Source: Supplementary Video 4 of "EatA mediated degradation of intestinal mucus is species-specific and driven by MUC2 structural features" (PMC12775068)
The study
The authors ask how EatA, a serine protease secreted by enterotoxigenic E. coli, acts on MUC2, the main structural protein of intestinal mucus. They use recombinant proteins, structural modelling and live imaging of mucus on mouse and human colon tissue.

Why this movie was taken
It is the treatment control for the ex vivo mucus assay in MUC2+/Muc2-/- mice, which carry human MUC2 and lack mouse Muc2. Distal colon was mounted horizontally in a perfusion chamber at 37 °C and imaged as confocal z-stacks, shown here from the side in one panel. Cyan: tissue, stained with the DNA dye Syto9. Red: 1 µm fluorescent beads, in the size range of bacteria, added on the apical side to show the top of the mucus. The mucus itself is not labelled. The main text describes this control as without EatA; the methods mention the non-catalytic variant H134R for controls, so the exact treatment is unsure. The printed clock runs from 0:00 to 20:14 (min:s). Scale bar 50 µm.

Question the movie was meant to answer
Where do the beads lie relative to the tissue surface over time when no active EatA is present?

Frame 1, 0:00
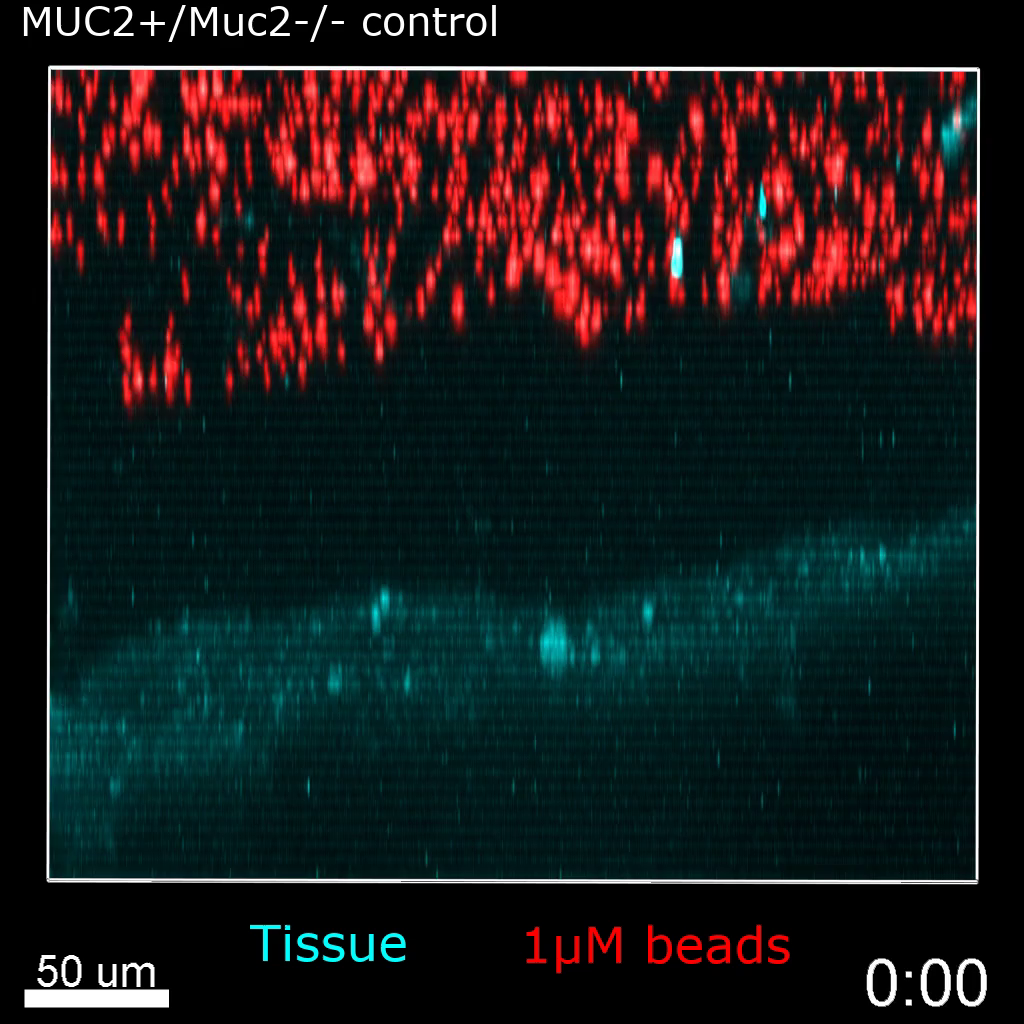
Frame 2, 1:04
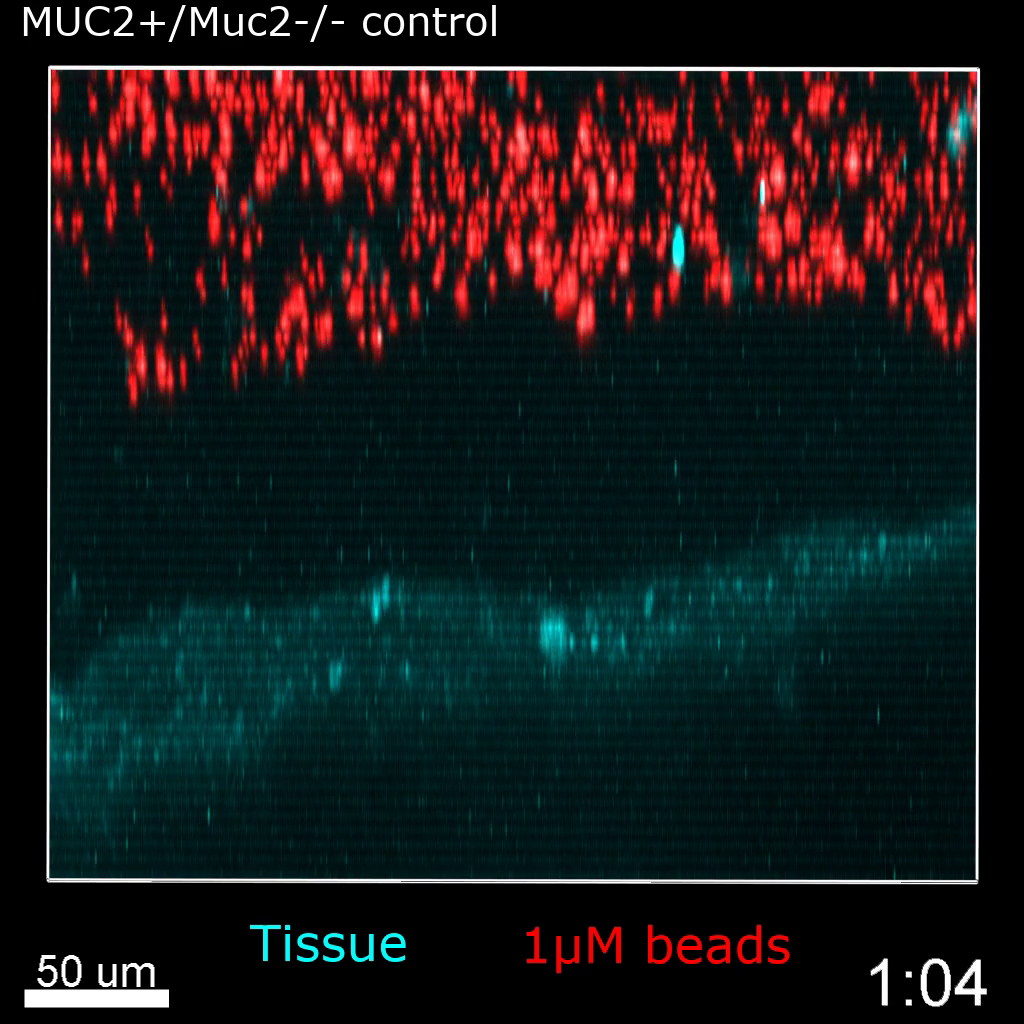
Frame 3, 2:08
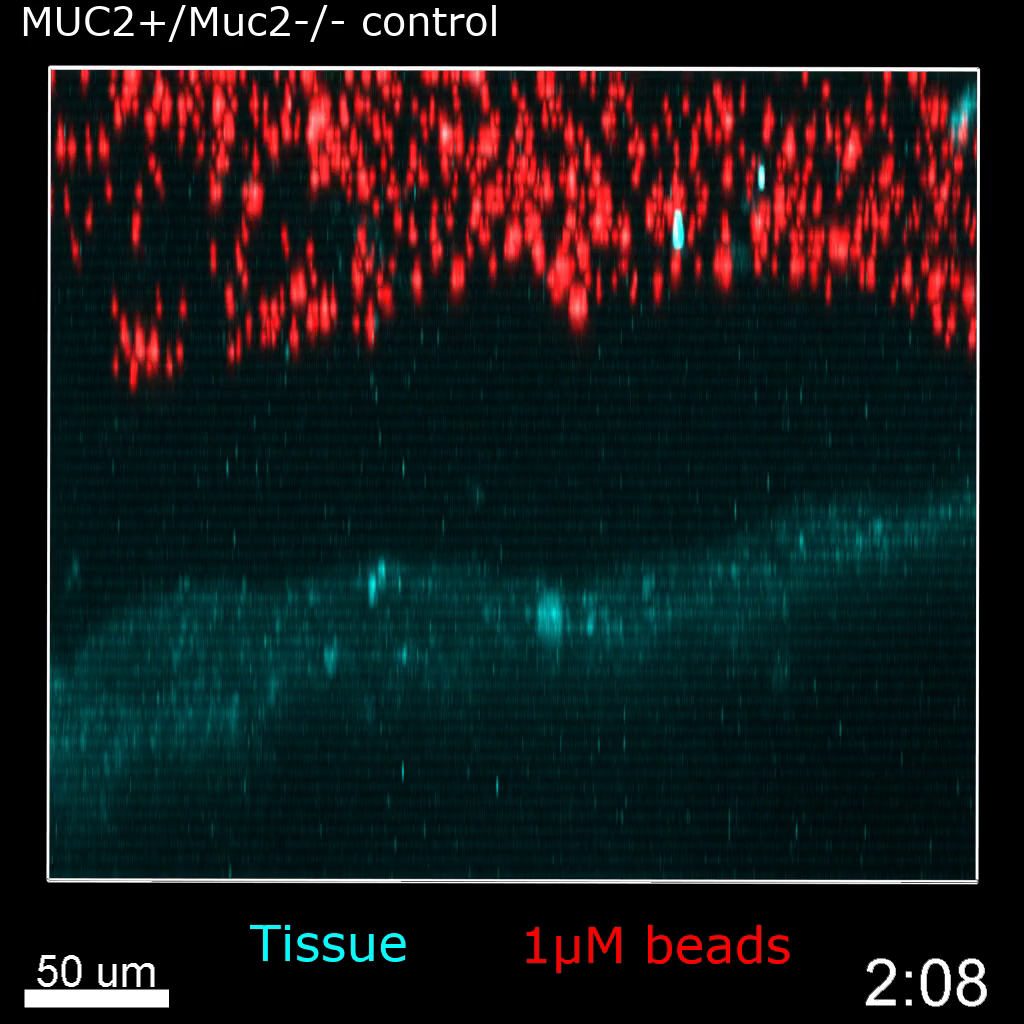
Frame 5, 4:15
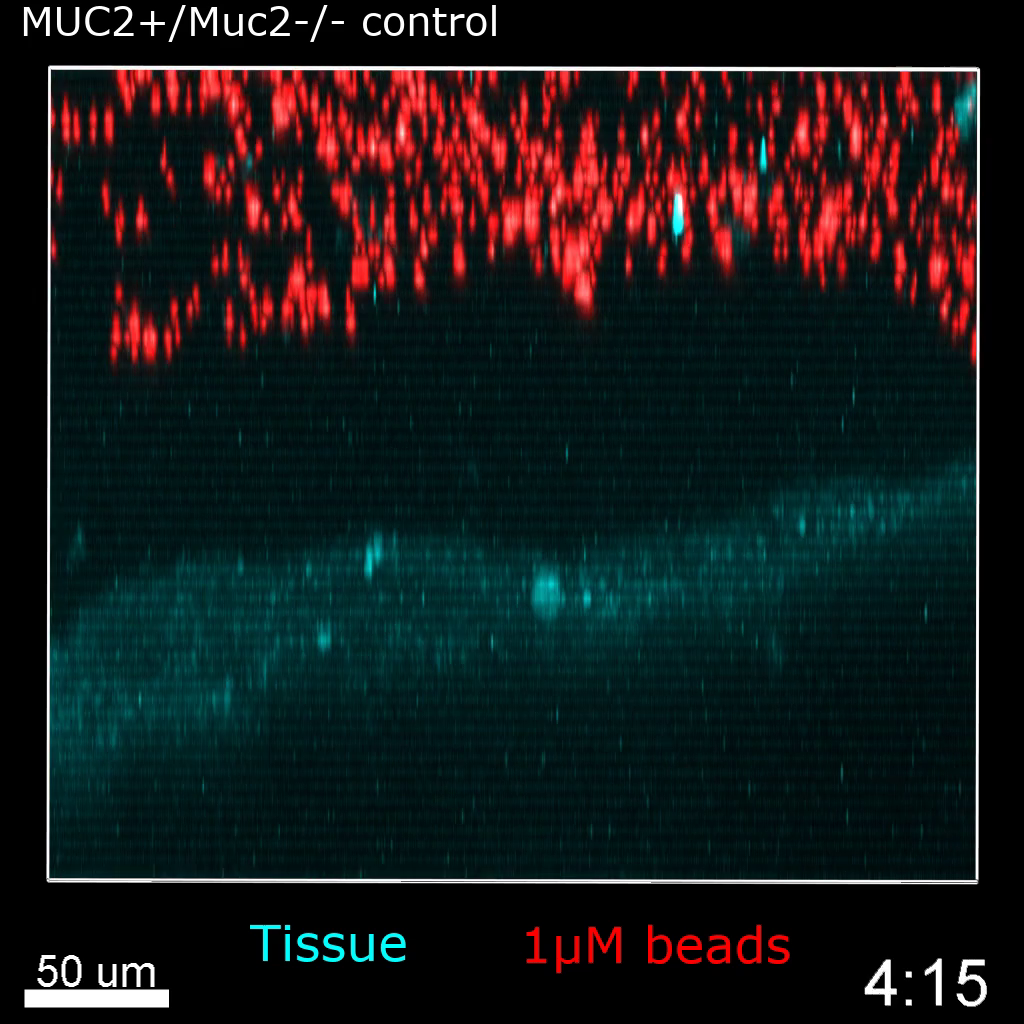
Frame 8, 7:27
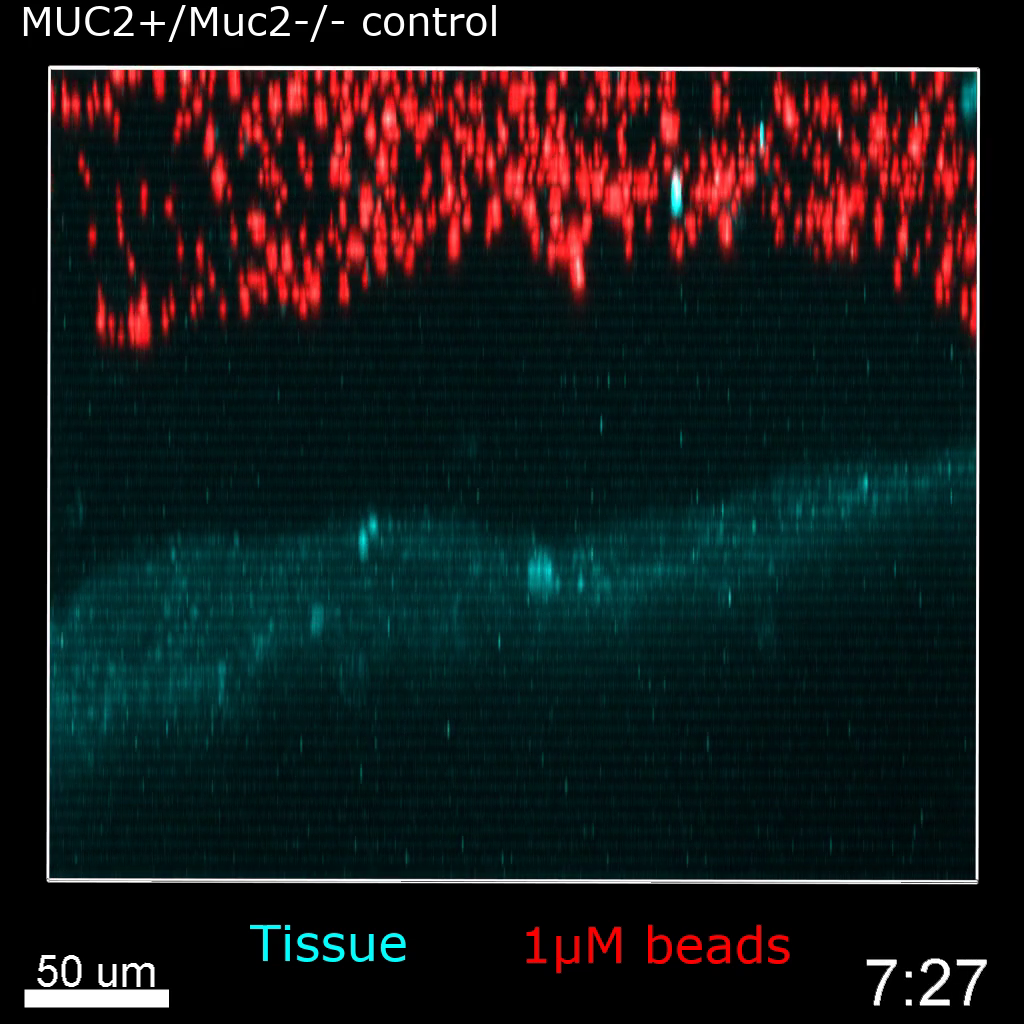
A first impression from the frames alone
Gel may flow outward through a bead front that keeps nearly the same height. Seen: the left interior body rises about 55 µm over the movie, against roughly 30 µm for tissue and front, and the central body also closes on the bead tip by roughly 15 µm. If the impenetrable gel simply grew as a block, the front should move out at least as far as a body inside it. Known: in mouse colon, dense inner mucus is converted by host processes into looser outer mucus at a fairly constant distance from the epithelium. Inference: the front could be a conversion boundary, held in place while material moves through it. This would be a steady turnover without EatA and would matter for reading the EatA movie. Compression of the outer gel, lateral flow and active migration of the bodies are alternatives. The centre loses much of this gap early, during tissue lifting, which favours some compression.

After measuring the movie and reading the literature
Mucus specks drift outward; bead front partly follows
In one control movie of humanised mouse colon, two faint specks inside the mucus end up closer to the bead layer above them, but after the early tissue lift only one of the two still outruns the beads, which is too little to show mucus passing through a standing front.

Two faint Syto9-positive bodies lie in the bead-free mucus of this control. The first reader saw them climb faster than the bead front and proposed gel flowing through a standing boundary. The tests that would decide this, a labelled mucus stripe or the depth of each object, cannot be made from this movie.

The motion is real. Both bodies (2 of 2) close on the lowest beads over 20 minutes. The left one rises 57 µm and nearby beads 31-35 µm. The tissue directly beneath lifts 36-44 µm, more than assumed. The fainter central body rises about 43 µm.

Timing changes the meaning. In the first seven minutes tissue lifts 20-30 µm and the bodies go with it, but the persistent bead tip rises only 16-17 µm. Later the tissue nearly stops; the central body and tip move about 15 and 12-13.5 µm. Almost all central closing is therefore early, as the reader suspected. The gap grows late in 18 of 19 bands, median 7.3 µm, although the median across bands is almost flat until the last frame.

The left body speaks against this reading: late it moves 26 µm and nearby beads 10-15 µm. It is 1 of 3 bodies tracked across movies. The beads above it arrived by about frame 8 and are not a fixed marker, and depth is hidden by projection.

In wild-type colon labelled + EatA, one body gains 11.7 µm on the tissue while the gap grows 11.6 µm between frames 4 and 17; from frame 6 the front gains more, 14.0 against 7.8 µm. Neither window shows a body outrunning the front. In all three mouse movies measured, the gap shrank when tissue rose or widened when it fell. A lagging bead layer fits, but mechanics were not tested, and the published wild-type curves look flatter. Fig. 4A's images also resemble the video labelled as control, so that treatment label is uncertain.

The paper plots flat bead distance in Fig. 4D and growth in Fig. 4F, without discussing bodies in the gel in the passages read; the image of Supplementary Fig. 3B could not be opened. Outward mucus flow is established, and inner-layer renewal with conversion at its surface is a published model.

The observation is confirmed in this one movie; the conversion-front reading is not supported, though not excluded at the left. What remains useful is a caution for this assay: tissue lift or fall in the first minutes goes with bead-distance changes of several to about 30 µm, so tissue position should be shown with thickness.

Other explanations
1. Standing conversion front with gel flowing through (first reader), about 0.12. For: left body late, 1 of 3 tracked bodies; flat median gap; the needle assay grows from about 85 to 160 µm in 60 min (Fig. 4F, read from the plot) while 1 µm-bead thickness stays near 95 µm (Fig. 4D). Against: central body and tip nearly match late; WT + EatA front keeps up or leads; no body reaches or crosses the front.
2. Depth projection: body and lowest beads at different y. Likely contributor to the left residual (about 0.5); untestable in a one-panel side view.
3. Local tilt or lateral flow at the steep left edge. Contributor, about 0.3: tissue rises 38-44 µm there; the body moves about 15 px right while most tissue landmarks move left.
4. Crawling cells, about 0.1: smooth paths that slow with the tissue speak against it, but two bodies cannot settle it.
5. Rigid stage or focus drift alone: rejected, since rises differ; it may form part of the shared early rise.
6. Scan-time skew: estimated, not measured, at about 1 µm; too small.
Contributor percentages overlap.

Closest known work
Nearest: PMC3398881 (opened). GalNAz labelling in mouse distal colon shows new Muc2 renewing the inner layer within hours, a labelled band inside it, and a model in which inner mucus converts to outer mucus at its surface; the authors could not analyse that conversion. Same: flow-through renewal. Differs: fixed tissue, hours, no bead front. Left as new: only two live tracks of specks in humanised mucus, too few to test conversion.
PMC11045866 (opened): states mucus growth of about 2 µm/min in mice, a constant luminal-directed flow; thickness by micropipette and bead penetrability in explants, no internal markers used for flow in the passages read.
PMC6851300 (opened): CLCA1 processes MUC2 and is hypothesised to act in the inner-to-outer transition; no live front.
PMC6085540 (tried, not available).
PMC12775068 (source, opened): growth and flat bead thickness in separate assays.

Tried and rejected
First automatic tracker for the left body locked onto tissue; replaced by a guided track with kymograph, so its path depends on my guide points. A first script returned nothing. Dense-bead patch tracking away from the tip hopped (minimum NCC mostly 0.49-0.74) and is not used. The central-body peak search picked tissue or noise in several frames. Fixed-threshold tissue edges were unstable; half-maximum used. In WT + EatA the tracker changed body between frames 3 and 4, so earlier values are unused. WT control gap jumps at frame 16 and is not used late.

